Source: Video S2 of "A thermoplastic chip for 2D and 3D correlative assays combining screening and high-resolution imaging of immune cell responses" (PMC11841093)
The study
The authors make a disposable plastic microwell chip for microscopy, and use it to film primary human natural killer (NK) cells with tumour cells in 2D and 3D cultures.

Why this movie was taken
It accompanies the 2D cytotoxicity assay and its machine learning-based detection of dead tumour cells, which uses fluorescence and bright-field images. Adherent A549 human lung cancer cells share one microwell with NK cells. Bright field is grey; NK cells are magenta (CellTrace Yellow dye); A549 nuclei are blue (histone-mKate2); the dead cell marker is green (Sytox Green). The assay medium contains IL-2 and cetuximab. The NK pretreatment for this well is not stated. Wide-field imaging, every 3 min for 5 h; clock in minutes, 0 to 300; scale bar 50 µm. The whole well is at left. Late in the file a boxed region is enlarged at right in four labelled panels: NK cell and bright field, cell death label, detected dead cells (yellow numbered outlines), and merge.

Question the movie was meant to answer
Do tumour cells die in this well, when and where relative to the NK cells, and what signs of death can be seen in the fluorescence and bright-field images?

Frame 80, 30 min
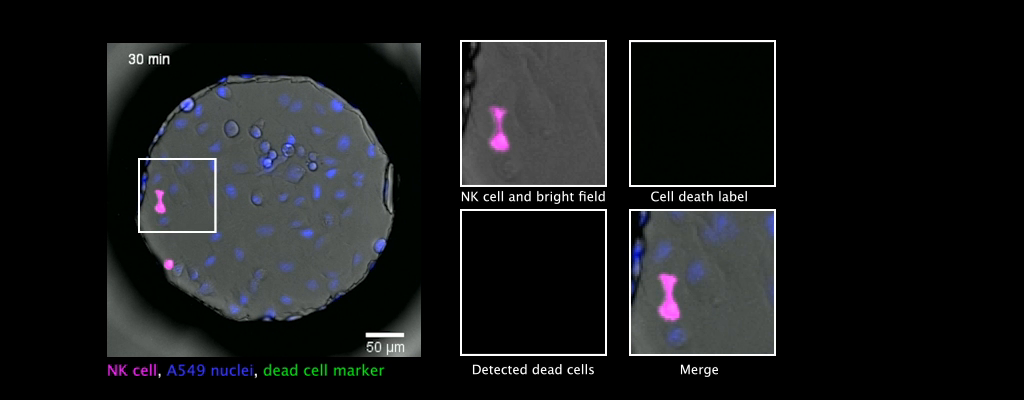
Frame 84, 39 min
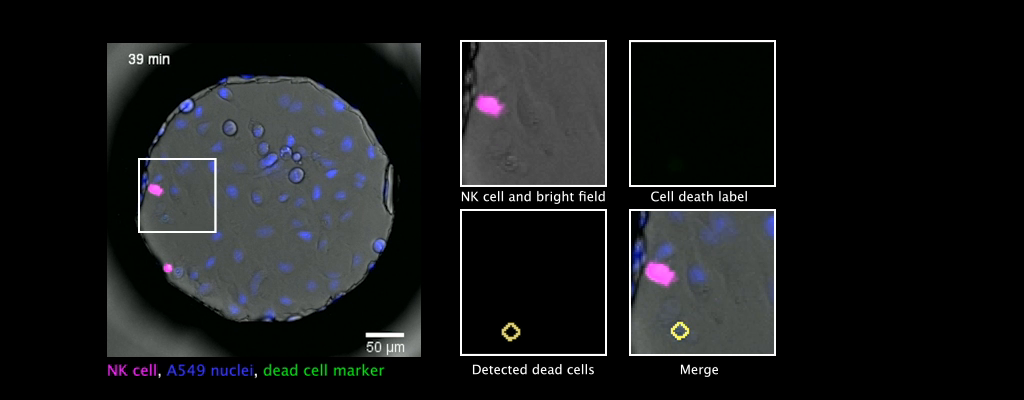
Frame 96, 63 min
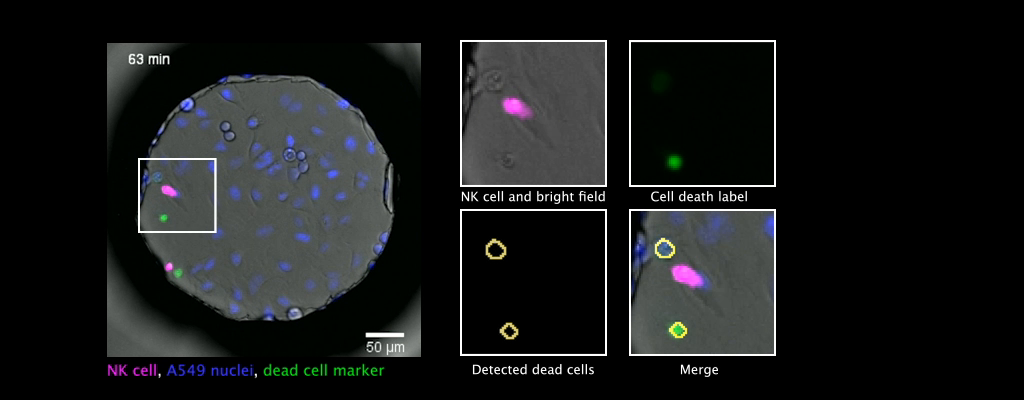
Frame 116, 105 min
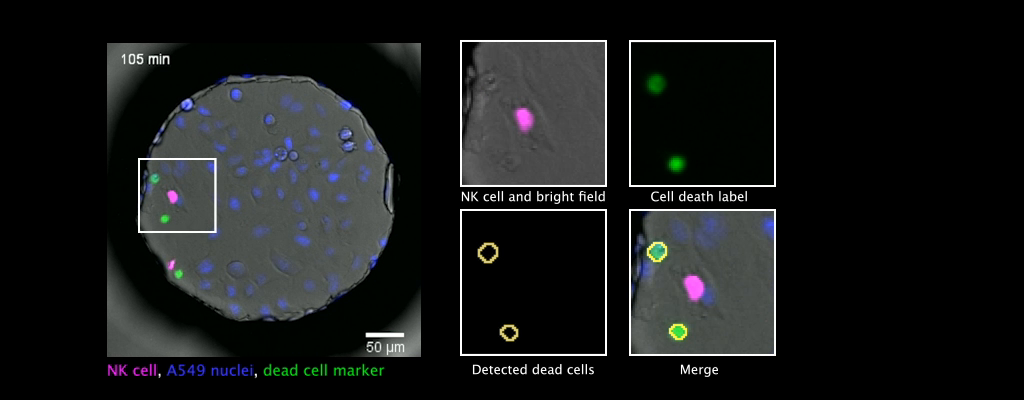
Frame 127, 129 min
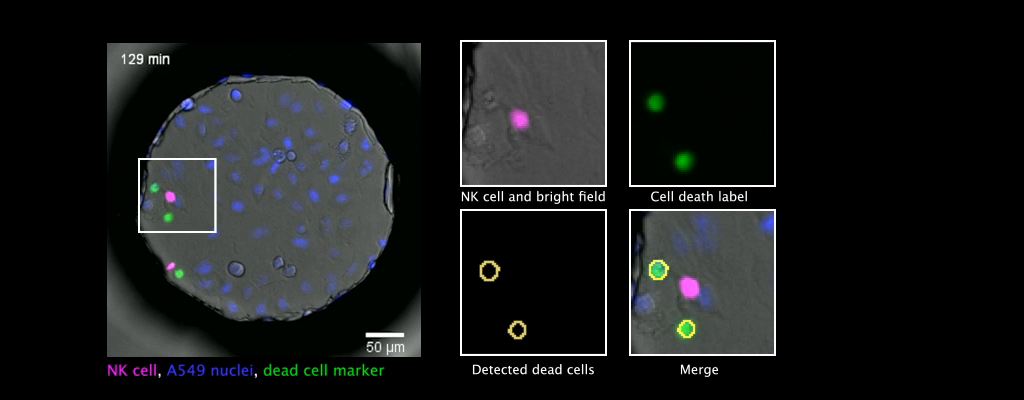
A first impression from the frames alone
Membrane failure seems to weaken with kill order in both NK series: fast Sytox, then slower Sytox, then none. Frames: the upper NK cell's first victim takes up Sytox soon after contact and becomes compact and bright. Its second victim fills more slowly and diffusely. Its third retracts and blebs at 144-153 min and stays Sytox-negative to 300 min. The lower NK cell's series looks similar: a clear Sytox death from 42-45 min, a faint haze from about 174-180 min that brightens slowly, then a Sytox-negative blebbing cell from 258-264 min. Earlier notes treated only the upper series as a switch; the new point is that a second NK cell repeats the order. Established: NK cells are reported to use granules first and death receptors later in a series. Inference: falling granule delivery could turn lysis into slow leakage and then sealed apoptosis. Limits: there are only two series, attribution of the later lower kills is uncertain, and the last lower target is followed for only about 40 min after collapse.

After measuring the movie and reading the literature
Last cell killed stays sealed in every series
In 4 of 4 filmed runs in which one natural killer cell destroyed several tumour cells, the first victim eventually let in a dead-cell dye and the last had not when filming ended, but the leak does not weaken step by step and its cause was not tested.

What fails first: the stepwise weakening, fast then slow then no Sytox, is not shown, and no test of pathway can be run on these files. What survives is an order of outcomes.

In the main well two NK cells each leave three dying A549 cells. First and second victims take up Sytox, the third does not, in 2 of 2 series. The upper third victim stays at background at 52 of 52 time points after it collapses. The lower third victim sits near the top of the live-nucleus range and is followed for only 40 min; its NK cell had left and was about 90 µm away at the collapse.

The middle step depends on the measure. Peak intensity rises more slowly in both second victims, 47 and 50 min against 23 and 27. Summed dye does not agree: 36 against 43 in the upper pair, 48 against 41 in the lower. The upper second nucleus begins about twice as wide, which slows its peak. Second victims do not leak later after contact.

Video S3 (mmc4) has two more series, with five kills marked by the authors. All 5 of 5 collapse without Sytox, including 2 of 2 first kills. That contradicts a rule that first kills lyse promptly. Yet when I measured each target to the end, only the first kill of each series leaked later, about 140 and 280 min after collapse; two of the later kills measured at baseline, and the third showed no green by eye. These late leaks look like secondary necrosis (inferred).

So in 4 of 4 filmed series the first victim ends Sytox-positive and the last negative, and Fig. 4D shows the same in stills. Random placing would give the four filmed matches about 1 time in 54, or 1 in 18 without the weakly followed lower series. The pattern was noticed after the fact, in published example wells, with earlier kills unknown and left-side contact order in mmc4 not established.

The source paper states that some cells die by morphology alone and draws, without comment, one such series. I found no analysis of Sytox by order in the passages and figure read. The nearest opened paper reports a switch from granules to death receptors for the last kill; slow FasL and fast granule killing by primary NK cells is also known. Whether granules, death receptors or target differences cause the order here is untested.

Verdict: sign and end-point order seen in few series; graded slowing not supported; mechanism open. Many single-NK wells with at least five hours after each collapse would settle it.

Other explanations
1. Mixed death modes with no order rule; matching by chance and follow-up (about 45%). For: 5 of 5 mmc4 kills sealed at collapse whatever their rank; L3 follow-up 40 min. Against: 4 of 4 end-point order.
2. Granule-first, death-receptor-last switch (about 25%, inside the order bias). For: published; U3 needed about 95 min of contact; Fig. 4I shows few granzyme B spots in one 3-kill NK cell. Against: mmc4 first kills do not lyse promptly. No pathway reporter.
3. Stepwise falling granule dose giving fast, slow, then no leak (about 10%). For: slower peak rise in 2 of 2 pairs, slower initial peak slope in U2. Against: summed dye and latency.
4. Filming ends too soon. Likely contributes to L3. For U3 (about 150 min negative) late leakage is also possible, since sealed cells in mmc4 took about 140 and 280 min. It does not explain why U1 and U2 leaked within their first hour.
5. L3 died without the lower NK cell (about 30% for L3 alone): NK absent at collapse; but it was there earlier, and mmc4 targets also collapse after the NK leaves.
6. Display artefact (under 3%): flat background, unclipped positives, live-nucleus baselines.

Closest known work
Nearest opened: PMC12064871 (passages), which summarises Prager 2019: serial killers use granzyme and perforin for first kills and switch to death-receptor apoptosis for the final kill. Same: early versus last kill differ. Differs: that is pathway evidence; here only Sytox and bright field, and first kills can also be sealed at collapse. Prager 2019 itself (PMC6719417) is not in the open collection, so I cannot say whether it plots membrane leakage by order.
PMC5216932 (opened): primary NK cells kill adherent targets by slow FasL after often multiple contacts, or by rapid granule killing after one prolonged contact. Same: two speeds of killing. Differs: no kill order in the passages read.
PMC6092488 (opened): granzyme and caspase reporters, proposed for serial killing; no Sytox order in the passages read.
PMC1828617 (not opened; abstract): serial killing with therapeutic antibodies.
PMC11841093 (source, opened). Left as new: the order of dye outcome in 4 filmed series, including late leakage only in the first kills of mmc4.

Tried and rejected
My first report called mmc4 a plain contradiction; measuring every marked target showed that only the first kill of each series later takes up Sytox, so I withdrew that. The stepwise gradient is not supported: it rests on peak intensity. First Sytox sum for U1 cut off part of the panel; redone. The first crops missed the lower NK cell. L2's 58% jump in the overview sum comes from blobs crossing at 258 min. Both main-movie NK cells dim at about 200-225 min; not pursued.

